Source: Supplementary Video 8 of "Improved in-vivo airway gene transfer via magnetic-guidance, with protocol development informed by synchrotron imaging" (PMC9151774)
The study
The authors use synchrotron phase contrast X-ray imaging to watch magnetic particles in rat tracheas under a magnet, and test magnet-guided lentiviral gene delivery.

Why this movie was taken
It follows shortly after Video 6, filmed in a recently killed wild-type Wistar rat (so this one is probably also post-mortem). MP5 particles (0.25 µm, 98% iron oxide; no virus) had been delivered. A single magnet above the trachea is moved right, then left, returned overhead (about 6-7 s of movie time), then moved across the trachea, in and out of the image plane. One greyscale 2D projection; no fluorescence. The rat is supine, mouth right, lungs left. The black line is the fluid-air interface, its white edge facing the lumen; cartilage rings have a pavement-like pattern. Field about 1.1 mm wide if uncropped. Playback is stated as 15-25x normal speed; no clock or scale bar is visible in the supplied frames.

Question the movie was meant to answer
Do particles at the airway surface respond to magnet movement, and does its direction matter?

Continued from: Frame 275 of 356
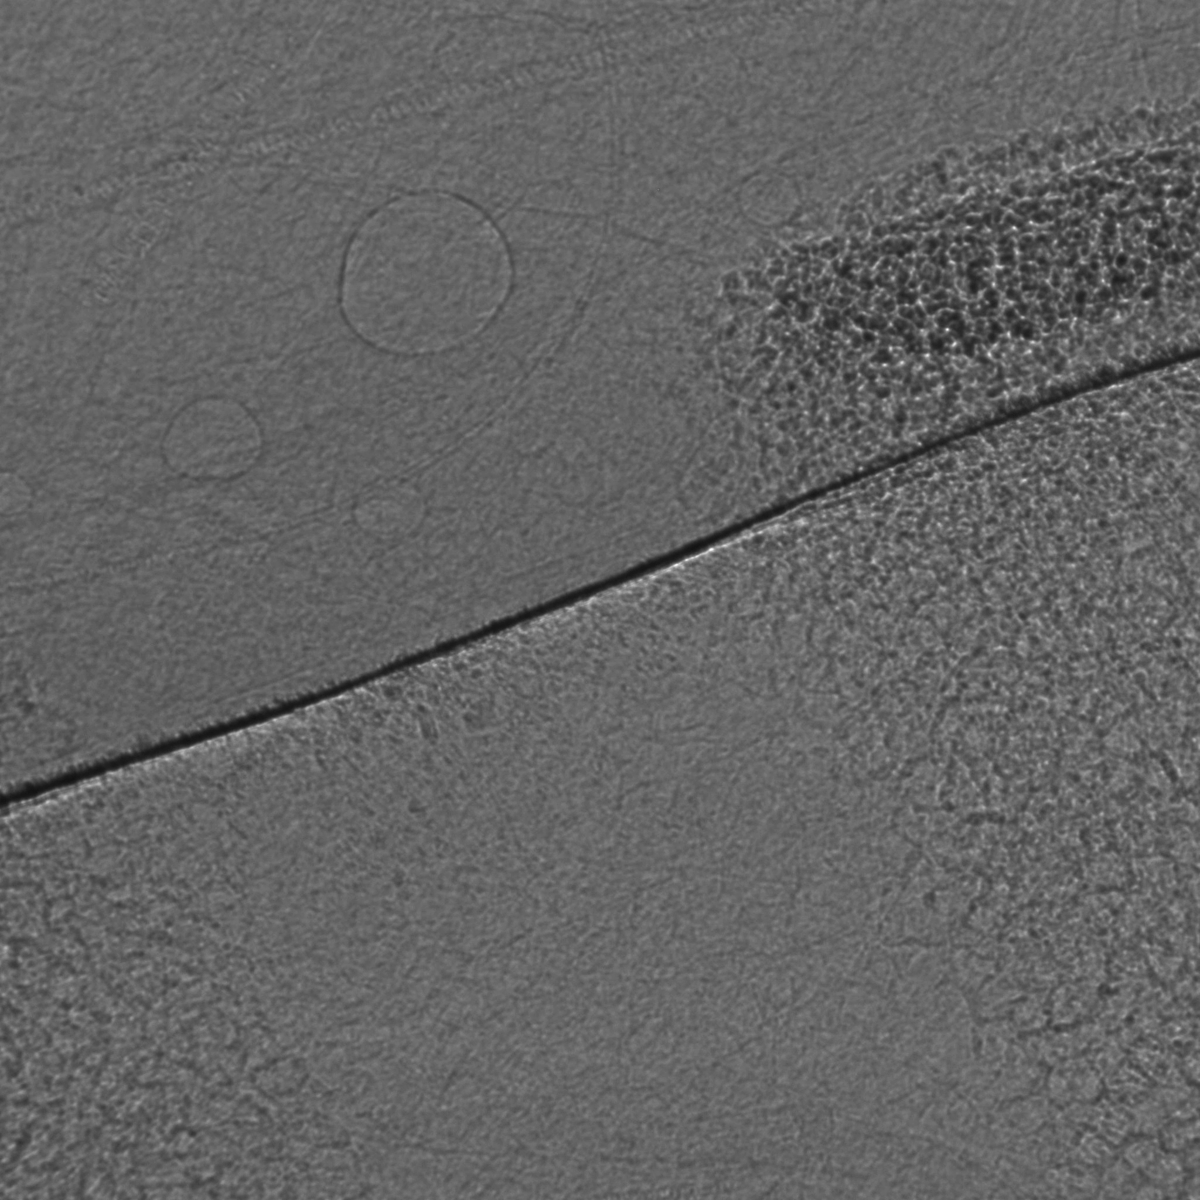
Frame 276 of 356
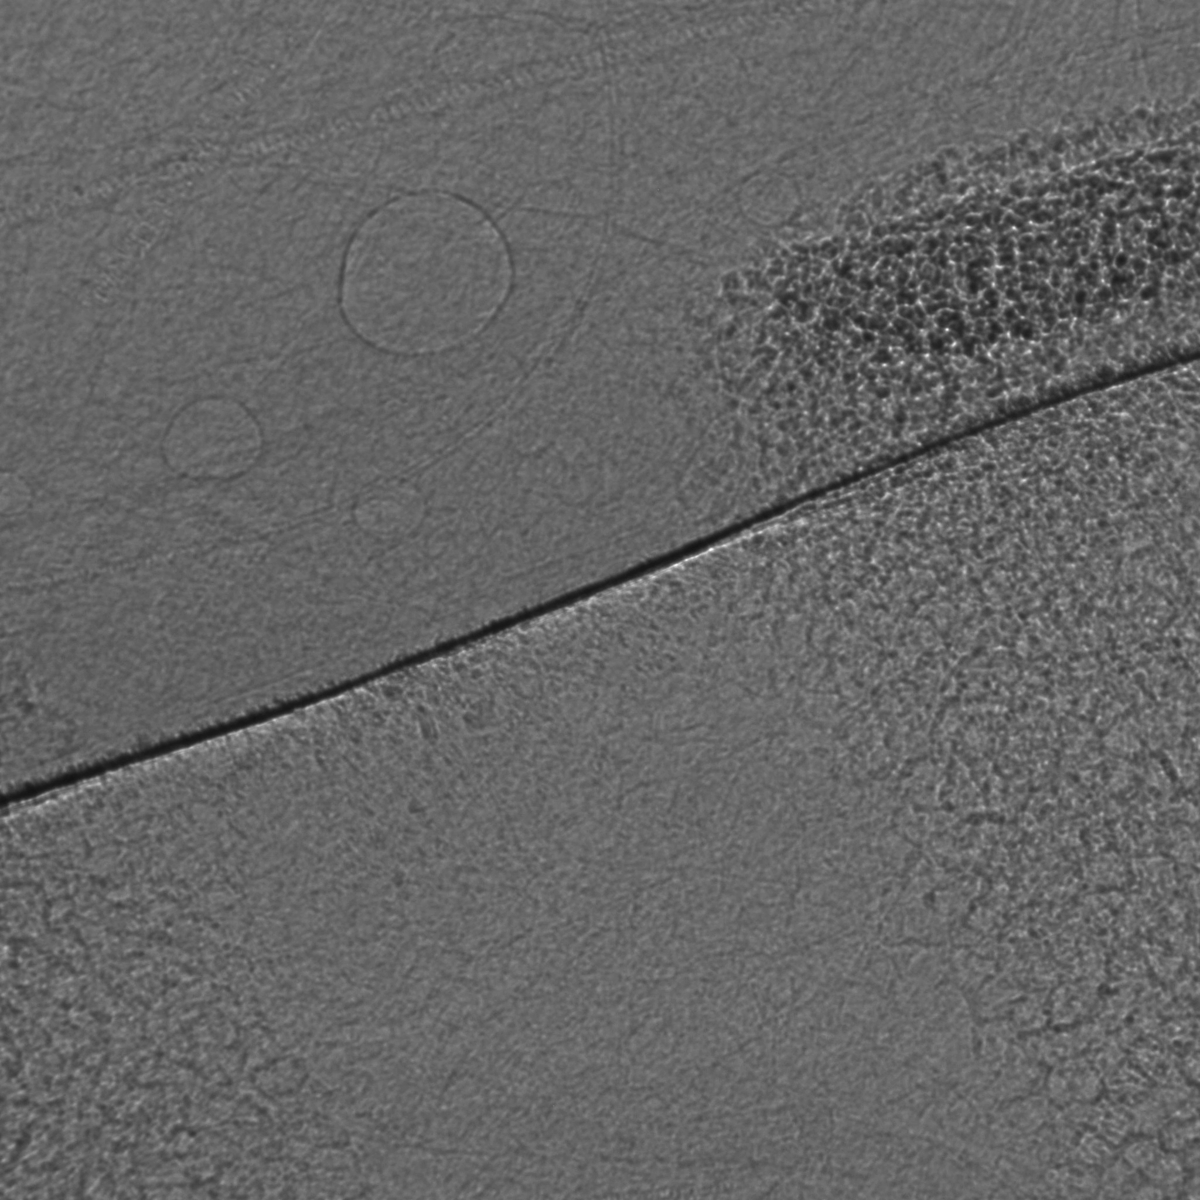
The liquid film is rebounding and the MP5 chains are still rising over this single-frame step. Beneath the mouthward ring, the air-fluid interface moves another 1.5 µm or so into the lumen, a steady continuation of the bow it had just begun, with the fine line still splitting from its lumen side. Between the rings, the short, faint streaks among the speckles persist, leaning slightly toward the mouth, and turn by a few degrees toward upright, though angles are uncertain in chains seen nearly end-on.

The ring cartilage and its superimposed texture over the lumen stay in place, so the film moves relative to the wall. Such a fast shift fits chains being turned by a moving magnet better than slow drainage. No particles visibly detach or sweep along the airway.

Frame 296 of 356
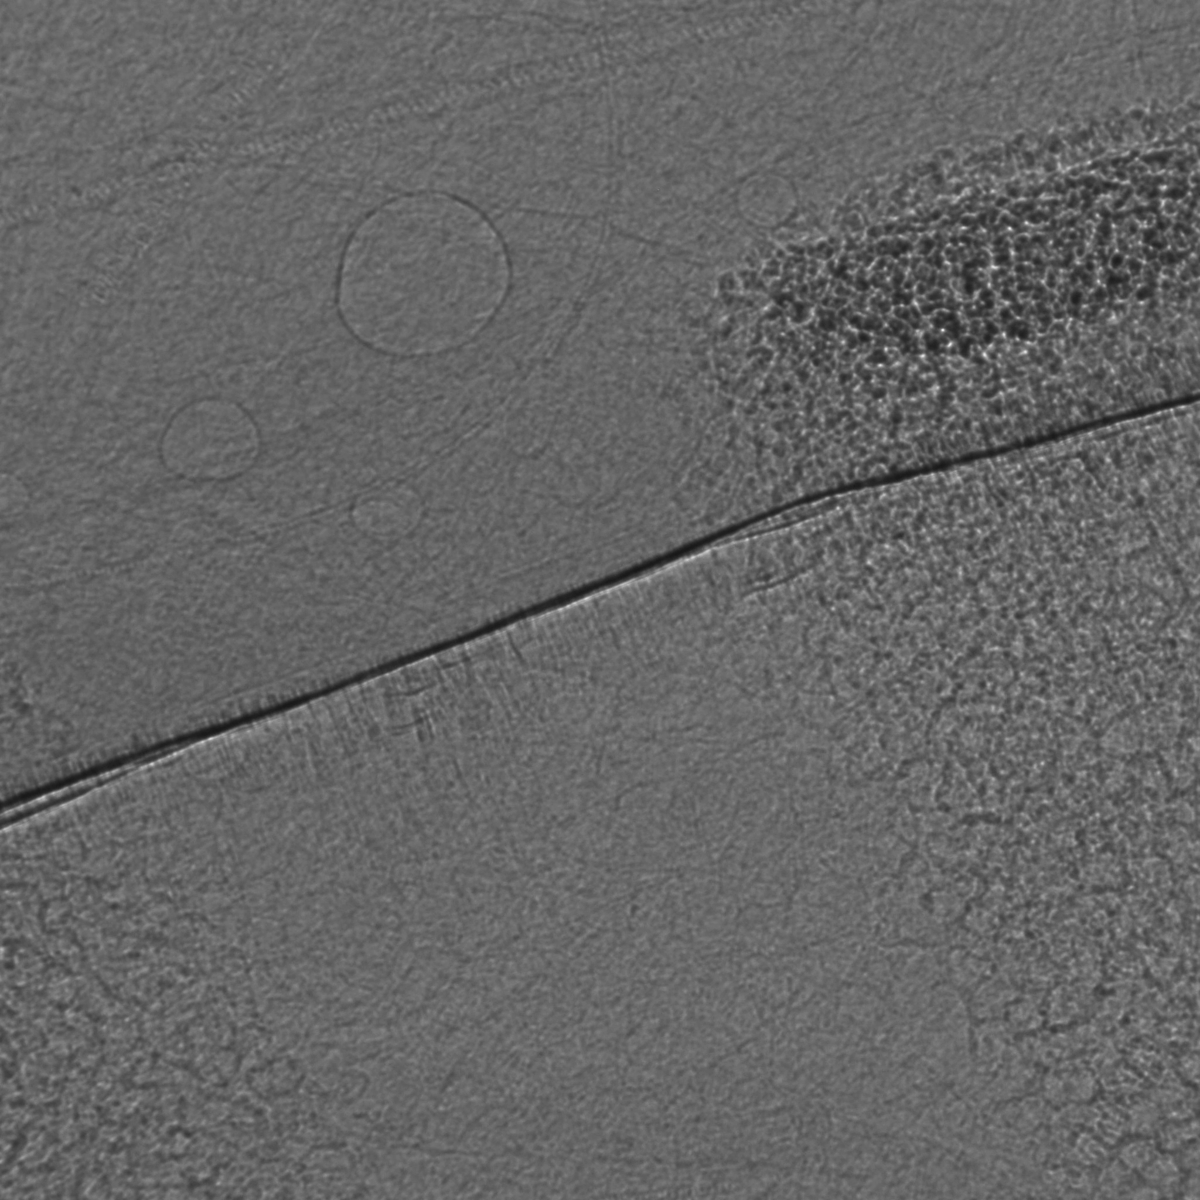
The MP5 chains are tilting back into the image plane, as expected if the magnet returns across the trachea toward overhead. Between the rings, the grainy fringe lengthens early into fine bristles that first lean toward the mouth, as they did on the way out, then straighten to roughly perpendicular to the wall, in the same region as before. Their return makes foreshortening the best explanation for the earlier thinning, although some loss remains possible.

As the chains rise, the air-fluid interface beneath the mouthward ring moves into the lumen by up to about 40 µm, slowing late, while the cartilage barely shifts. The lungward interface moves out less, and the part between barely moves. Bristles also reappear on the tissue side. This rebound strengthens the link between upright chains and liquid held outward, though direct magnetic pull could contribute.

Split interface lines return near both rings, and curved streaks return near the mouthward ring edge and in the cluster. Both recur whenever the film is held outward, so the split lines are probably liquid contours, and the streaks either contours or persistent clumps that show only in this state.

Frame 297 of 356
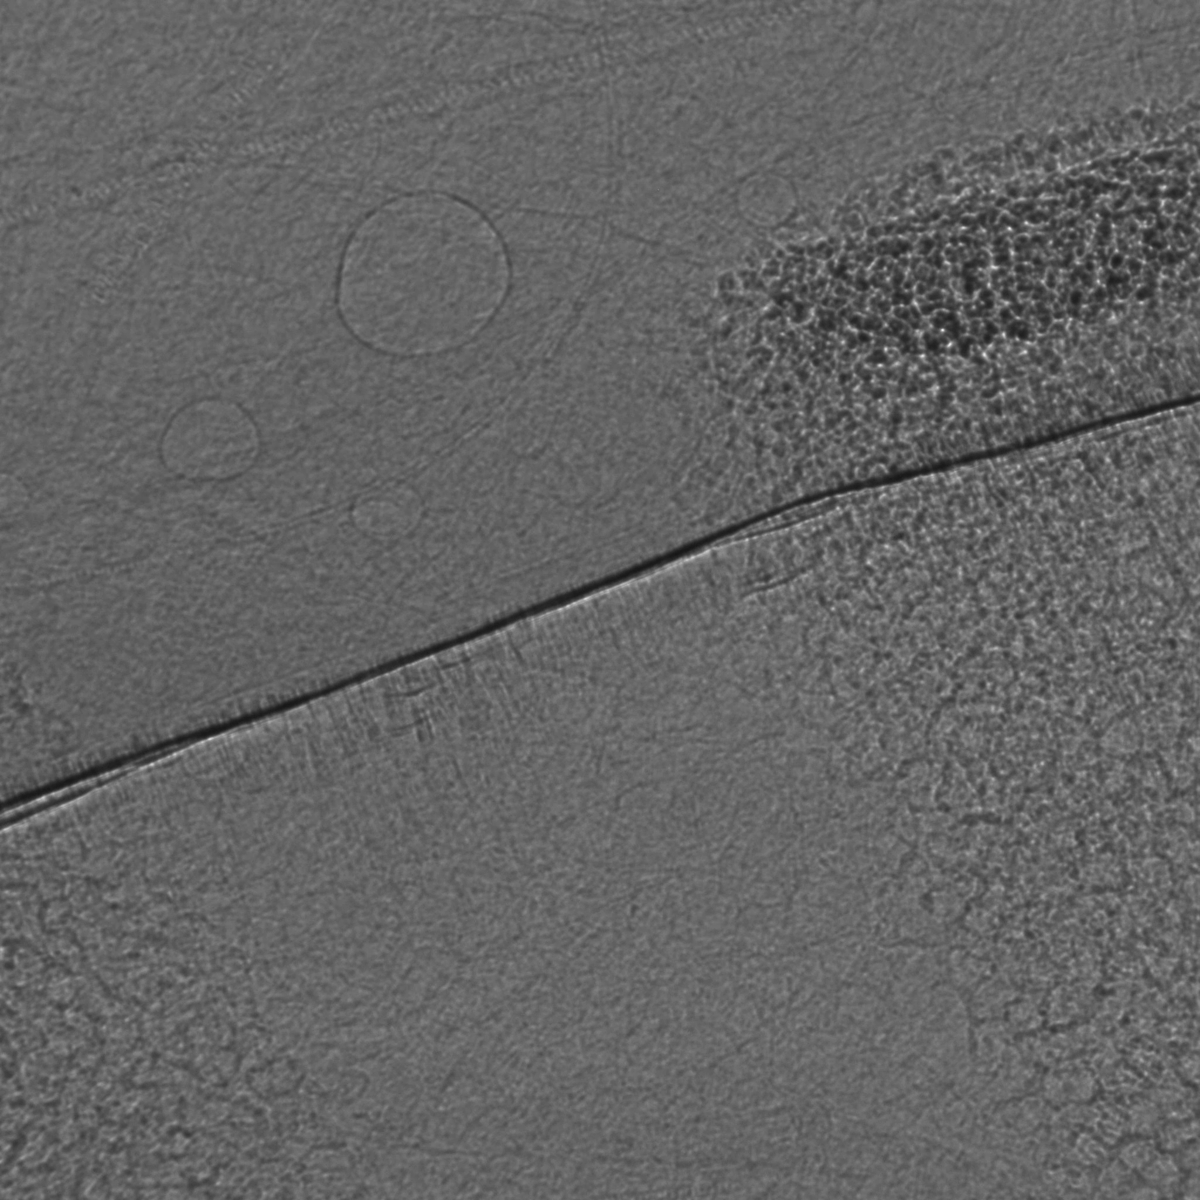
The MP5 chains hold their restored pose over this single-frame step. Between the rings, fine bristles still stand roughly perpendicular to the wall, neither lengthening further nor leaning toward mouth or lungs beyond frame-to-frame noise. That fits chains already close to alignment with a magnet near overhead, though one step cannot show whether it has stopped, and a small remaining sideways tilt would be hard to see.

Beneath the mouthward ring, the air-fluid interface creeps a little less than 1 µm farther into the lumen, the tail of the slowing rebound, so the liquid film is probably approaching a balance between the chains holding it outward and surface tension flattening it. The bristles on its tissue side, the split lines near both rings and the curved streaks also persist, so none was a one-frame artefact. The cartilage does not move, and no particles visibly detach or travel along the airway.

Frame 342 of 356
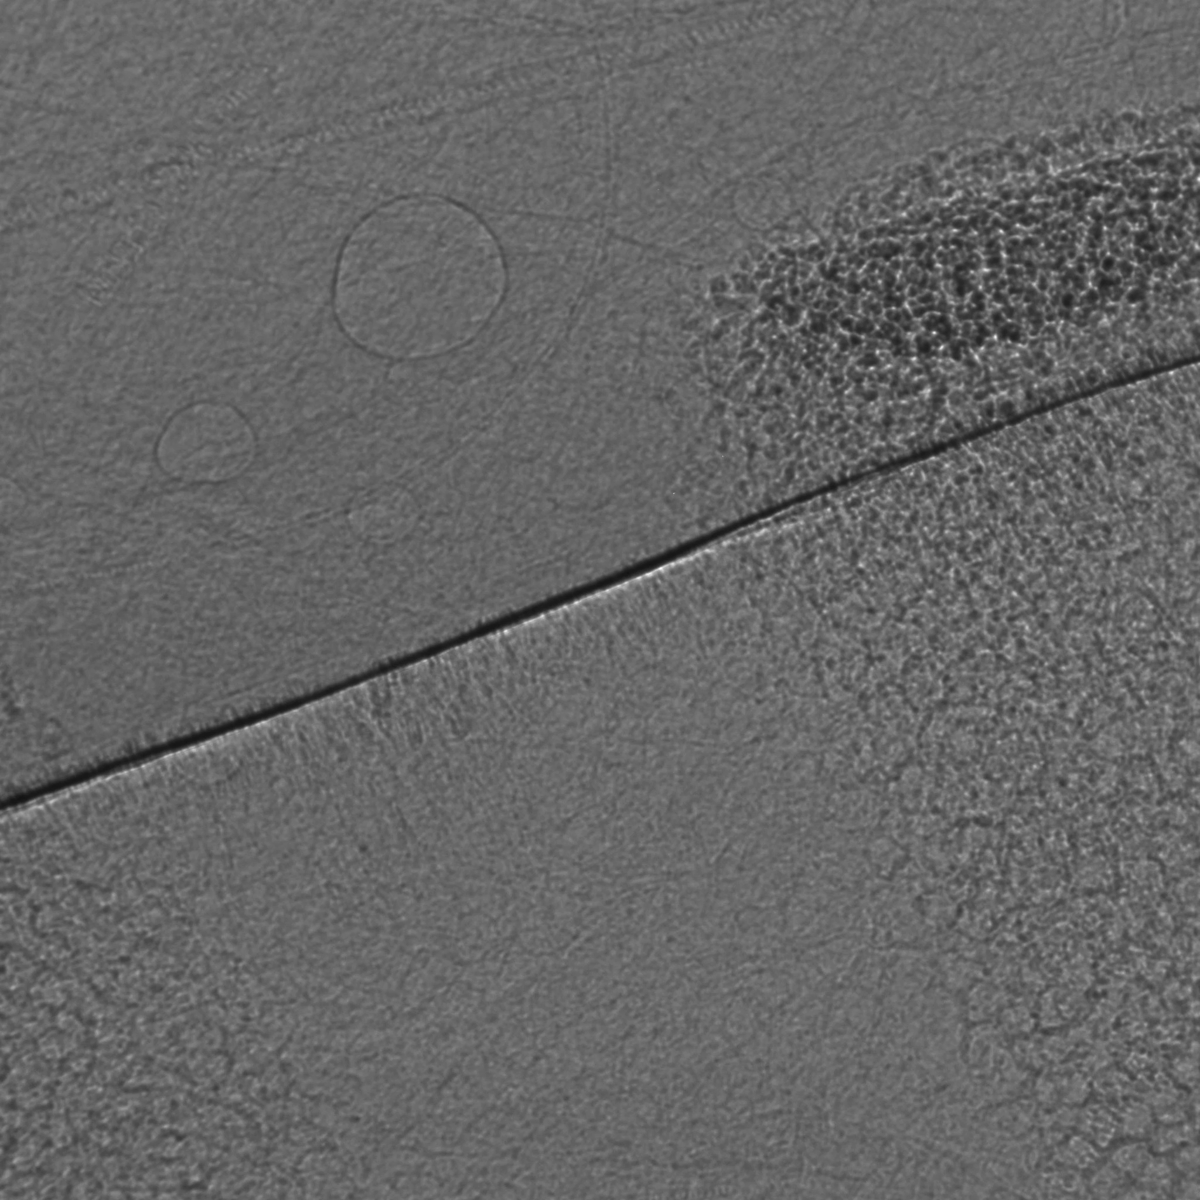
The MP5 chains pass through upright and probably begin tilting out of the image plane again, as expected if the magnet continues across the trachea. Between the rings, the bristles first become clearer and more regular as the curved streaks fade, still roughly perpendicular to the wall, then grow finer and fan slightly near the end without a shared lean toward mouth or lungs. Their spacing matches the pattern seen before the sideways excursion, displaced about 35 µm lungward, much as the wall has drifted. Many chains have therefore returned to the same attachment sites.

The air-fluid interface beneath the mouthward ring first edges 2-3 µm farther into the lumen, then retreats in two steps: a small one, a brief slowing, and a faster one, totalling about 35 µm. The cartilage shifts only a few micrometres. Near the lungward ring the main interface line hardly moves, but the second, deeper line draws back by about 12 µm and merges with it. Because many bristles are still visible, a small sideways tilt may suffice to release liquid held outward, or a changing magnetic pull may contribute.

The fading streaks and merging lines suggest that the film is smoothing and evening out across the airway. Particles show no net travel along it.

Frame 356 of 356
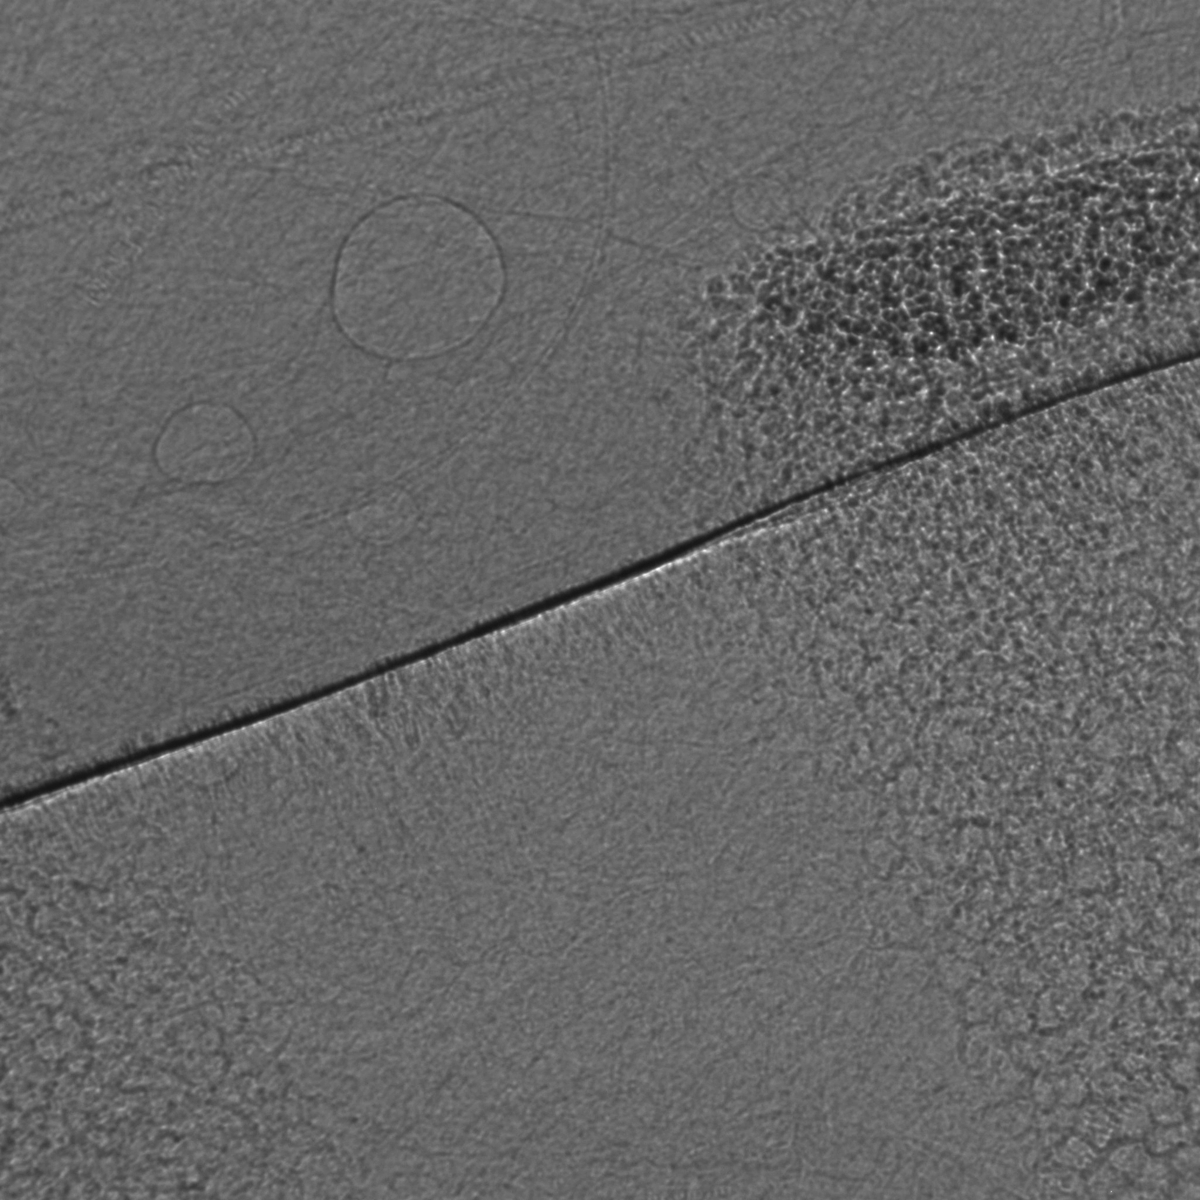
The MP5 chains and liquid film nearly settle as the movie ends. Between the rings, fine bristles remain, fanned slightly and without a shared lean toward mouth or lungs, so the chains are probably only partly tilted out of the image plane. Beneath the mouthward ring, the air-fluid interface stays close to the wall, its earlier rapid retreat having slowed to a few micrometres at most, comparable to the small tissue drift. A thin line on its lumen side near that ring's edge separates slightly more clearly, suggesting that liquid height still differs across the airway. The film is probably near a balance between surface tension and the chains' pull.

Across the movie, magnet direction appears to set chain angle reversibly while the main cluster stays between the rings. Field alignment is therefore much clearer here than transport along the airway; movement across it remains hidden by projection. Whether such motion improves gene transfer cannot be judged from this virus-free test.

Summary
In this recently killed rat trachea, magnetic force, adhesion and surface tension appear to govern MP5 particles at the airway surface. Cilia may not have stopped, since excised rat tracheas can still move particles [PMC6662859], but no such transport is seen. The particles probably form chains that align with the field. At 25 frames per second (inferred), times are movie seconds; the whole movie spans roughly 4-6 real minutes.

- 0-1.6 s (frames 1-41): Upright chains rotate, free tips lungward, until nearly flat, fitting a mouthward magnet.
- 1.6-4.2 s (41-104): They stand up, then lean the opposite way, by only about 35 degrees.
- 4.2-6.6 s (104-165): They become upright again and stay so; the film then swells about 8 µm.
- 6.6-11 s (165-275): They lean modestly mouthward, shorten and become speckles, fitting tilt out of the image plane. Speckles are clearest and deepest near frames 200 and 265 and sparser between, as if chains pass end-on twice.
- 11-14 s (275-356): Bristles return, then fan slightly.

The fluid surface beneath the mouthward ring retreats toward the wall as chains lie down and rebounds as they rise, by up to about 45 µm. The cluster stays between the rings.

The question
The movie answers this largely. Particles clearly respond: chains tilt one way (frames 20-41), stand up (83), lean the other way (104) and recover (147). Direction matters for orientation: the magnet's movements along the airway fit opposite in-plane leans, whereas movement across it fits foreshortening (211-275), with bristles returning at 296. The magnet is not visible, so matching movements to frames relies on the stated sequence. Its stated return overhead at 6-7 s comes after the chains are already upright, so that matching is approximate.

Along the airway, no net transport relative to the wall is evident. The same bristle spacing recurs after each excursion, shifted lungward only about as far as the wall drifts. In the authors' capillary (Video 3), MP5 strings tilt the same way but are then swept along, so something in the airway probably holds them, though the magnet's path and distance may differ. Projection hides movement across the trachea. There is no still-magnet control, and gene transfer was not tested.

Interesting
1. Film coupling beneath cartilage. The fluid surface moves most under the mouthward ring and little between rings. Chains may displace liquid that pools there, perhaps changing vector contact. Movement is clear, but cause is uncertain: the film swells near frame 160 with no change in chain angle, and is still retracted at frame 356 despite visible bristles, so direct magnetic pull may contribute. Test particle-free fluid and different particle doses with the same magnet path, using tomography.

2. Recurring chain positions. Bristles fade and return at the same spacing, moving with the inner wall, which suggests anchorage by mucus, surface tension or epithelium. I am confident of recurrence, not of the anchor. Compare mucus-washed tracheas, or add a mucolytic, and track single chains at higher resolution.

3. Slow tissue creep. Across the movie, the mouthward ring edge drifts lungward by roughly 60 µm, while round bodies in the overlying tissue drift about 35 µm. These may be fat cells, though the largest, about 155 µm across, could be something else. The creep could be post-mortem relaxation, drying or unequal sliding of layers. Both the drift and its unequal size are clear. Film without particles or magnet, with fixed markers; stain fat histologically.

